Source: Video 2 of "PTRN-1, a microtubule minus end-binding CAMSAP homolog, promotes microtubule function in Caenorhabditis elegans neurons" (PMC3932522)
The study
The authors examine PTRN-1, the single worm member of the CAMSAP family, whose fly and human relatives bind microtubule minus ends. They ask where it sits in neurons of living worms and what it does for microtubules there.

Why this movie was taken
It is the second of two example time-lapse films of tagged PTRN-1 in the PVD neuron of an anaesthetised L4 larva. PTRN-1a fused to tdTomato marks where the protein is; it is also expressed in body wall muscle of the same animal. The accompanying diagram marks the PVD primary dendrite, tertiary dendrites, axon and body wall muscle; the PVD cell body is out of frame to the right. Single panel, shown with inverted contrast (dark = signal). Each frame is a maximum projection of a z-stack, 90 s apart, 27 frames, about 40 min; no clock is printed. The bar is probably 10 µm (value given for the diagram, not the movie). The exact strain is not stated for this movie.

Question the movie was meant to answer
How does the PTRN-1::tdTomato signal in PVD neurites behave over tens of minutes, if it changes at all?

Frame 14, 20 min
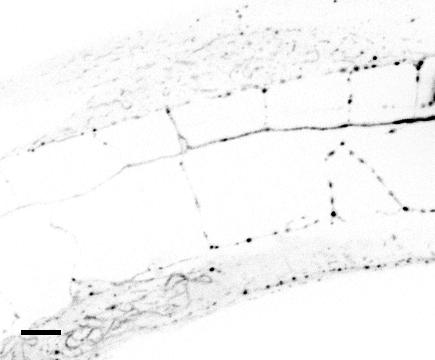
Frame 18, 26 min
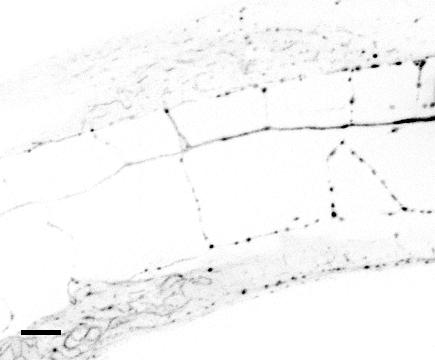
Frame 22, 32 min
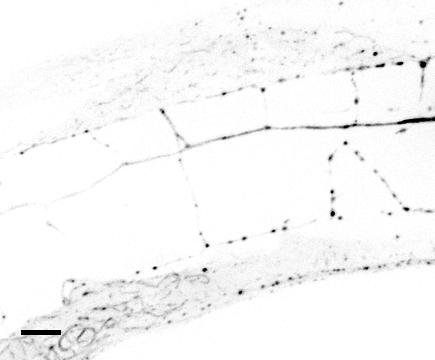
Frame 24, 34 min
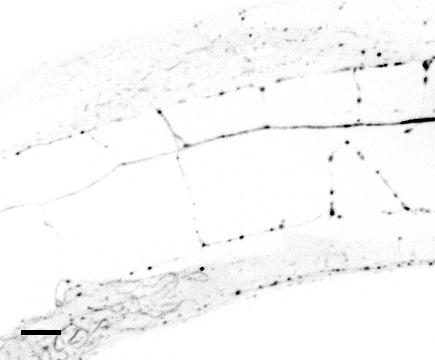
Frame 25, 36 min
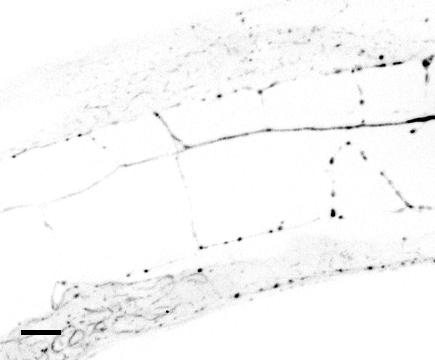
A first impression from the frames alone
Branch base and PTRN-1 focus in the primary dendrite part by about 4 µm. Seen: a bright dendritic focus starts under the branch base. From about 20 min the base shifts proximally, and by 39 min it is about 4 µm from that focus (bar assumed 10 µm). The focus keeps nearly constant spacing to the next distal dendritic focus. The branch also changes from upright to slanted, because its tertiary end shifts much less than its base. Inference: the base may slide along the dendrite, or the PTRN-1-bearing microtubule bundle may shear inside its membrane. Either would mean branch points and microtubule landmarks are mechanically separable in a living dendrite. No comparable opposite shift is obvious during the earlier body shortening, so it may not be a simple elastic response.

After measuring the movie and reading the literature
A dendrite branch drifts off its protein spot
In one anaesthetised worm larva, the foot of one nerve side branch and a bright spot of a microtubule-binding protein in the main dendrite start together and end about 4 micrometres apart, and the film cannot show whether the branch, the membrane or the microtubules moved.

What cannot be tested comes first: the movie has one label, maximum projections and a saturated focus, so membrane, microtubules and depth cannot be separated, and the event is one junction in one animal.

The observation itself is real. A PTRN-1 focus lies under the foot of a dorsal side branch of the PVD primary dendrite. Foot and focus coincide at first, are about 4 px apart at 20 min and 17.7 px apart at 39 min, about 4.4 µm if the bar is 10 µm. The focus keeps its distance to the next distal focus within about 5%, while the foot moves toward the cell body and the branch tilts. The parting starts at about 10-13 min, earlier than reported.

The first reader treated the focus as a microtubule landmark. The authors' diagram shows a ventral branch leaving the dendrite at almost the same point. Its apex stays closer to the focus, while the dorsal branch and one ventral arm move with the foot. I favour two junctions, first superimposed, being drawn apart along the shaft. That the focus marks the ventral junction is inference: the stem is nearly invisible, and the apex moves twice as far as the focus.

The tests against simple pulling by the body are clear. From frame 18 separation follows body lengthening (r=0.99), but a third of it arises while the body shortens or holds still, and at equal body length the gap is 0 early and 12-14 px late. The reader was right that this is not a simple elastic response. The new stretch carries normal, not thinned, label. So sliding or unzipping of the foot, slip of the bundle, or a fold opening in depth all remain possible.

It does not repeat as such. Of three measurable sites, one opens. Another in the same arbor closes and largely reopens, 12 to 7 to 10 px. In Video 1 a PTRN-1 bar at a branch foot shortens from 12 to about 6 px. Two further junctions were too faint. The sample supports no claim about dendrites in general.

The paper says puncta move slowly, divide and merge; its figures on PVD show static images or 110 s kymographs of mostly immobile puncta. Closest elsewhere are tension-driven junction shifts in cultured axons and microtubule sliding in PVD anchoring mutants. What is left as new is one in vivo example with an unresolved mechanism, hence moderate interest.

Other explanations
1) Base slides or unzips along the shaft (about 25%). Seen for: opening before lengthening; mismatch at equal body length; new gap carries ordinary label (305-470 against 270-295 distally); one proximal mark approaches the base, about 15 -> 9 px. Against: that mark is weak and its tracking ambiguous; the ventral right arm moves with the base. 2) Microtubule bundle shears inside membrane, or the focus itself is displaced or divides (about 15%). For: source says puncta move slowly, divide and merge over 40 min; distal foci keep spacing. Against: it is mainly the base that moves; wild-type PVD microtubules are reported anchored; PTRN-1 puncta mostly immobile in 110 s. Needs a membrane marker: cannot be run. 3) Projection: a fold or slack in z opening, or branch and dendrite crossing (about 16%). For: only maximum projections; the dendrite step at the focus flattens from about 3 to 1 px as the gap opens. Against: windowed signal rises (about 42 -> 58 control-pixel equivalents) instead of being conserved, weak because of saturation and brightness drift. 4) Drift or compression alone (<2%).

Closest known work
Nearest in kind: PMC5478281 (opened), axon zippering in cultured mouse neurons: vertices move about 1 µm/min under tension-adhesion balance, and it cites fast branch-point shifts after force imbalance. Same: a neurite junction shifts. Differs: cultured axons, no PTRN-1, no dendrite. Nearest for the shear reading: PMC7159925 (opened), PVD microtubules slide and buckle at branch points when cortical anchoring is lost; mutants, tubulin label. PMC9714909 (opened): PVD PTRN-1 puncta largely immobile. PMC5298879 (opened): worm neurites under body strain. PMC8321406 (opened): static PVD junctions, 4-way only 1.7%, which fits two close three-way junctions. PMC3930908 (opened): static PTRN-1 localisation. PMC3932522 (opened): source. Left as new: one in vivo PVD example, with a PTRN-1 focus as reference.

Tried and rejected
Reversible elastic response to body length: came out against. Stretch-thinning of the gap: not seen. Fold with conserved intensity: not supported, but saturation limits the test. Ventral stem attachment by line scans: weak or inconclusive. Control junctions: third dorsal branch stalk is too faint (offsets scatter -7 to +9 px, ending 0 to -4); leftmost branch likewise unusable. Branch 4 tracking failed for f10-17 in a check and was redone; the a check branch-4 correlations are discarded. Soma-front values at f2-3 in a check are threshold failures. The dTop168 and dTert263 tracks in a check wandered and were replaced in a check. A check crashed. Literature searches found no report of this event; not exhaustive.

